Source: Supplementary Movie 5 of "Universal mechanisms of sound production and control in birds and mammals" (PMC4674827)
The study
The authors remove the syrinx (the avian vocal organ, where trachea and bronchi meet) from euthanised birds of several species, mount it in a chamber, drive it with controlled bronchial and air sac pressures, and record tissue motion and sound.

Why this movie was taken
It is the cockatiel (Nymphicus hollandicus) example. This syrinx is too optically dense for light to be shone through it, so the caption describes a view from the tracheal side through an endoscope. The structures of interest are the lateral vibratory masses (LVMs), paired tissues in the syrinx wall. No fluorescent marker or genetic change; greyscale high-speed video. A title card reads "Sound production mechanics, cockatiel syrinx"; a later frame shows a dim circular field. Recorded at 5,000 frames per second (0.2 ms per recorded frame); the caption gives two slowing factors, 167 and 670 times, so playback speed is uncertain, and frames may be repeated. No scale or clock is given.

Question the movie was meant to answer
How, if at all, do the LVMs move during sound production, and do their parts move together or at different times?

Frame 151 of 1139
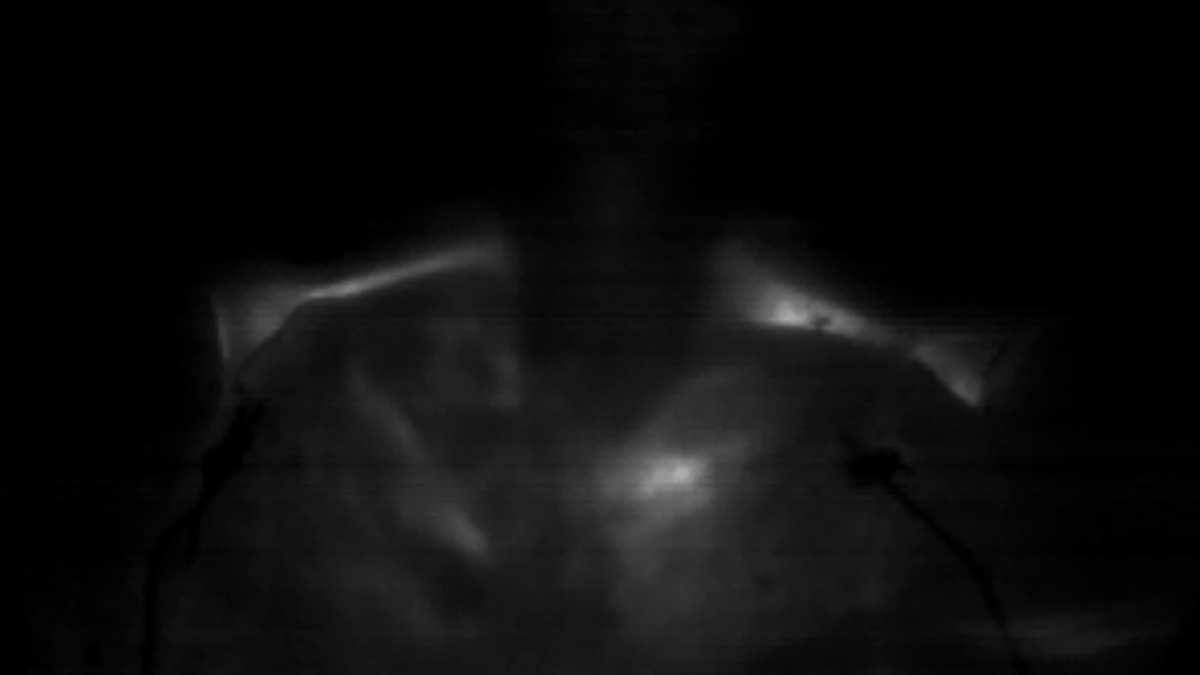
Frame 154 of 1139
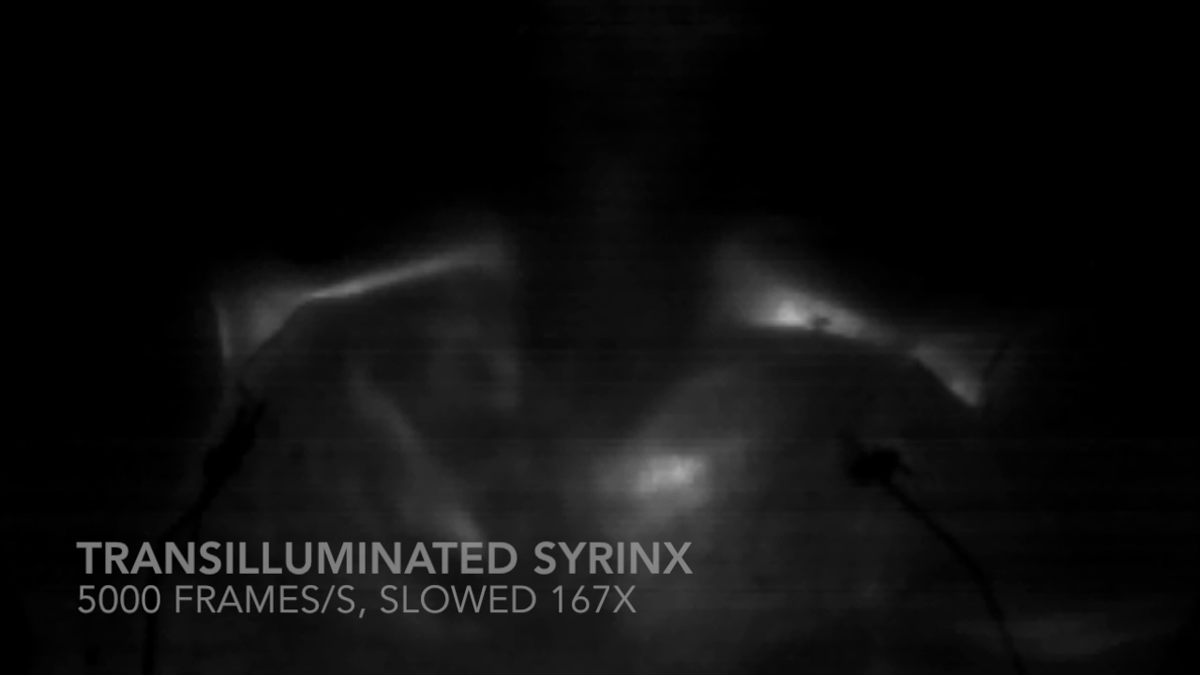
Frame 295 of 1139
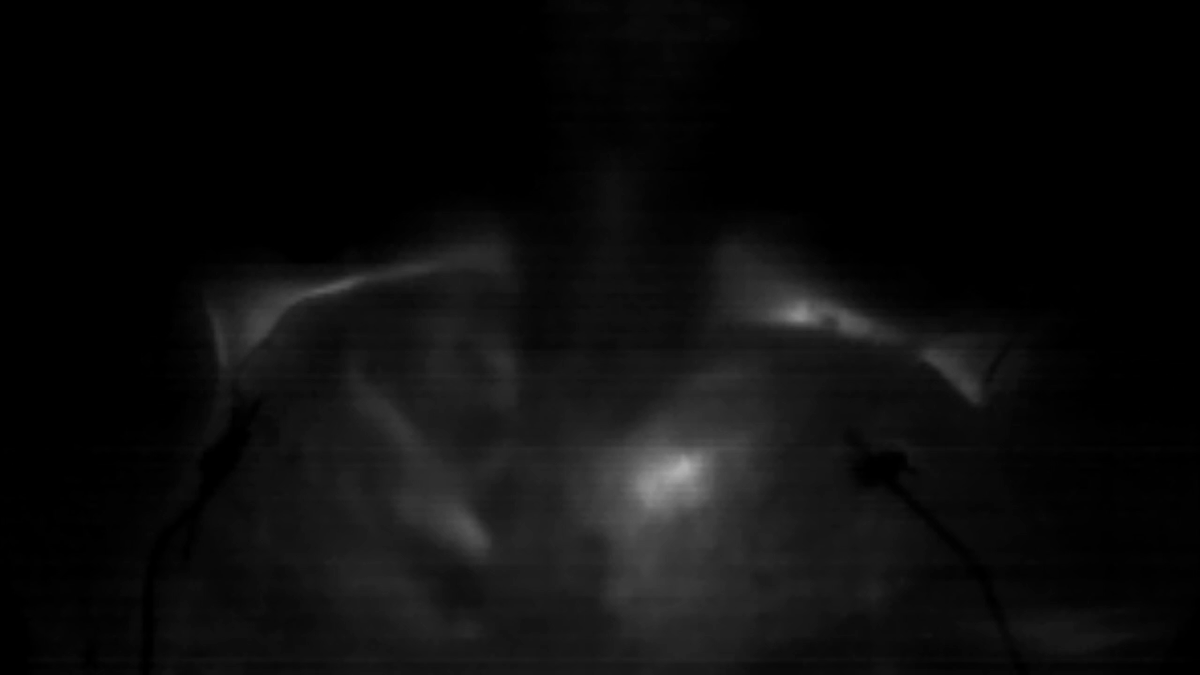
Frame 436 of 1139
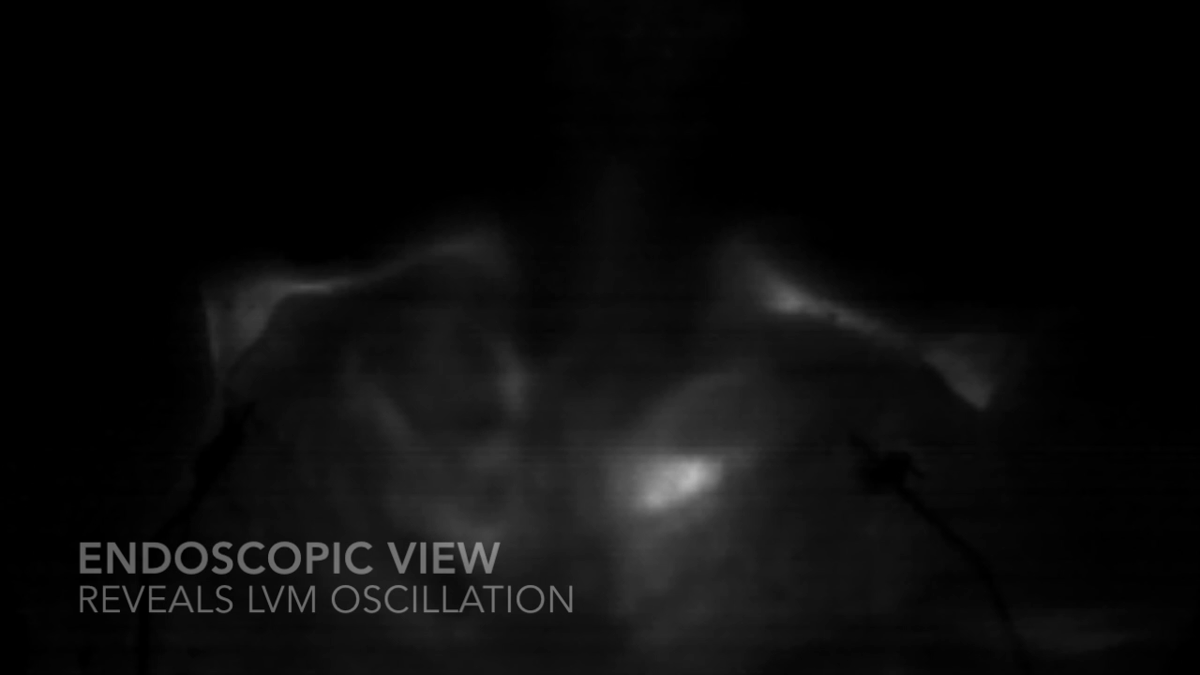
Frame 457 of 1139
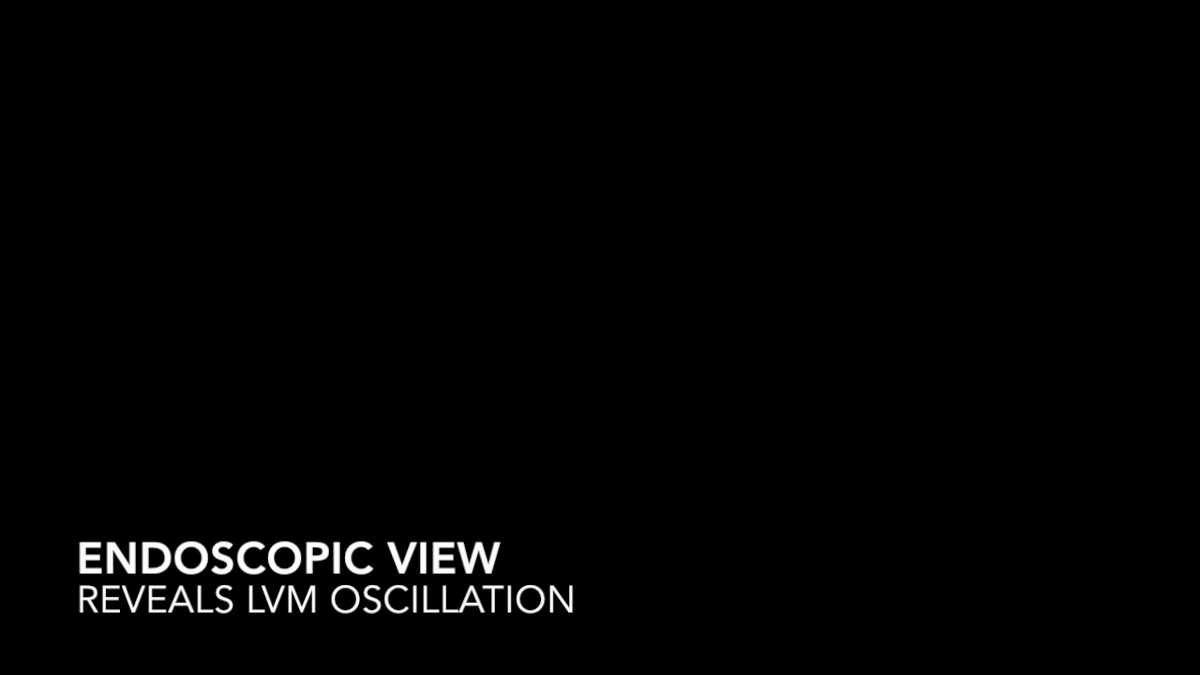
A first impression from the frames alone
The two sides of one syrinx lock at different rhythms, 1:2, after starting at the same rhythm. Frames: at onset one membrane kinks as the other narrows, once each per cycle near 1.25 kHz. Later one membrane bends deeply about every 1.85 ms (540 Hz), while the opposite membrane and the bright patch beside the midline narrow or brighten about every 0.92 ms (1.08 kHz). Both sides are sampled by the same recorded frames, so they differ in waveform. Established: coupled, unequal self-oscillators can show subharmonics, and asymmetric vocal folds can desynchronise. Inference: a real period-doubled or 1:2 locked state, which would give a parrot syrinx nonlinear, two-rhythm output without any neural control. The cause could equally be uneven suturing or passive wall flapping.

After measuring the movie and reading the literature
Parrot voice organ walls slip into two-cycle rhythm
In one recording of an air-driven cockatiel voice organ, the outer wall first moves the same way every cycle and later settles into a pattern that repeats only every second cycle, on both sides and not on one side as first thought; whether the sound source itself does this is untested.

The decisive tests are missing: the sound and uEGG that went with this clip, the skipped frames, and a second preparation. What follows is therefore about wall motion in one clip of one cockatiel syrinx.

The syrinx is opaque and the authors label this view as showing no LVM motion. The outer wall and light patches nevertheless move strongly. At onset every region repeats each cycle, near 1.2 kHz, with no half-rate power above the floor, although that window is short. The rhythm falls to about 1.1 kHz and, in 5 of 10 channels, a weak slow doublet appears; it may be two frequencies or a slipping half-rate rhythm. It merges near frames 290-300. From frame 301 a slow component at 540-542 Hz is found in 8 of 10 channels and a fast one at 1081-1085 Hz in all 10. The twofold relation holds within 3 Hz in 8 of 10; two miss it. Relative phase is steady in 4 of 4 channels tested.

The first reader put the two rhythms on opposite sides. That is wrong. Both sides carry both, and the half-rate rhythm is most dominant in the right lateral wall (power ratio 5.2), then the left membrane (about 3.3), and weakest beside the midline (0.16). The division is by structure.

Rates above 1250 Hz fold in the decoded frames. A 1421 Hz rhythm would be nearer the paper's 1450 Hz but would make the steady twofold relation an accident. A 1960 Hz vibration with its harmonic also keeps that relation and would be ordinary; it would need an onset without its fundamental. The 540/1080 reading fits best and 1,100 Hz lies in the paper's pressure map, but absolute rates are inferred.

Evidence against a change in the sound source: the endoscopic part, sampled fully and showing the LVMs directly, is single-period at about 1.61 kHz, and Fig. 3 shows single-period uEGG and sound. Passive wall or suture flapping is thus at least as likely (0.45) as LVM involvement (0.42). Of five other movies none shows the effect, but only tinamou and pigeon were usable negatives.

In the parts opened (Figs 3 and 6, Methods, captions, supplement text) the paper does not report this; Figs 4 and 5 were not viewed. Subharmonic vibration is known in excised larynges (PMC8018220) and expected from theory (PMC11966158). What is left as new is one imaged switch to two-cycle wall motion in a parrot syrinx. Absence of nerves follows from the preparation; the cause is untested.

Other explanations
1) Passive outer-wall or suture flapping at half rate while the LVMs stay period-1: about 0.45, slightly ahead of LVM involvement. For: half-rate share is highest laterally and lowest near the midline; endoscopic LVM view is period-1. Against: midline-right patch and left lower loop also carry 540 Hz (amplitudes 9.7 against 24.0, and 10.7 against 10.1), but these are brightness signals that wall motion could modulate.
2) Left and right as separate oscillators locked 1:2 (first reader): about 0.03. Both sides carry both rhythms and the largest half-rate ratio is on the right.
3) Folding, fast rate truly about 1420 Hz (near the paper's 1450 Hz) with an unrelated slow motion: about 0.05. It needs an accidental relation with the sampling rate, held within 13 degrees over frames 305-410.
4) Folding, f0 about 1960 Hz with its harmonic near 3920 Hz (ordinary period-1): about 0.06. It keeps the 1:2 relation, so locking does not exclude it. Against: onset would be harmonic without fundamental (inference). By eye only, even frames 324, 356 and 388 on the supplied sheets fit 540/1080 better; not measured.
5) Lamp flicker, repeated frames, compression: about 0.02. Half-rate power is absent at onset and about 0.25 grey levels in background.

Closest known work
Nearest opened: PMC8018220 (passages), subharmonic (type 2) vibration in excised rabbit larynges by high-speed imaging. Same: ex vivo, airflow-driven, subharmonic state. Differs: mammal larynx, folds imaged directly.
PMC11966158 (passages), review: period doubling, p:q locking and biphonation in vocal organs, with period doubling frequent in coupled vocal and ventricular folds; cites Fee et al. 1998 on syrinx nonlinear dynamics. Differs: general, no parrot imaging in the passages read.
PMC4674827 (opened), the source: cockatiel shown as period-1.
Not opened: PMC2569999 (mockingbird, unavailable); PMC11966155 and PMC9707786 (monkey and bat larynx, search abstracts only).
Left as new: an imaged switch from period-1 to period-2 wall motion in one excised parrot syrinx. Searches 27, 28, 31-34 and 39 returned no such report; older paywalled work is not covered.

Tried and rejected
Left-versus-right reading: rejected. Decoded frames as 0.2 ms samples: rejected. Even frames and original file: not available. Endoscopic part as the same event: rejected, it runs at about 1.61 kHz and would fold to 893 Hz. Pigeon half-rate power of 18%: came from pooling segments at 222 and 168 Hz; neither has a half-rate peak, though weak unexplained peaks at 226, 392-398 and 565 Hz (3-6%) remain in its later segments. Endoscopic half-rate value of 0.21 was noise and caption contamination (floor 0.26); local regions give 0.0013 or less. My own earlier wording of a definite two-frequency stage: withdrawn, only 5 of 10 channels show the doublet and a phase slip would look alike.

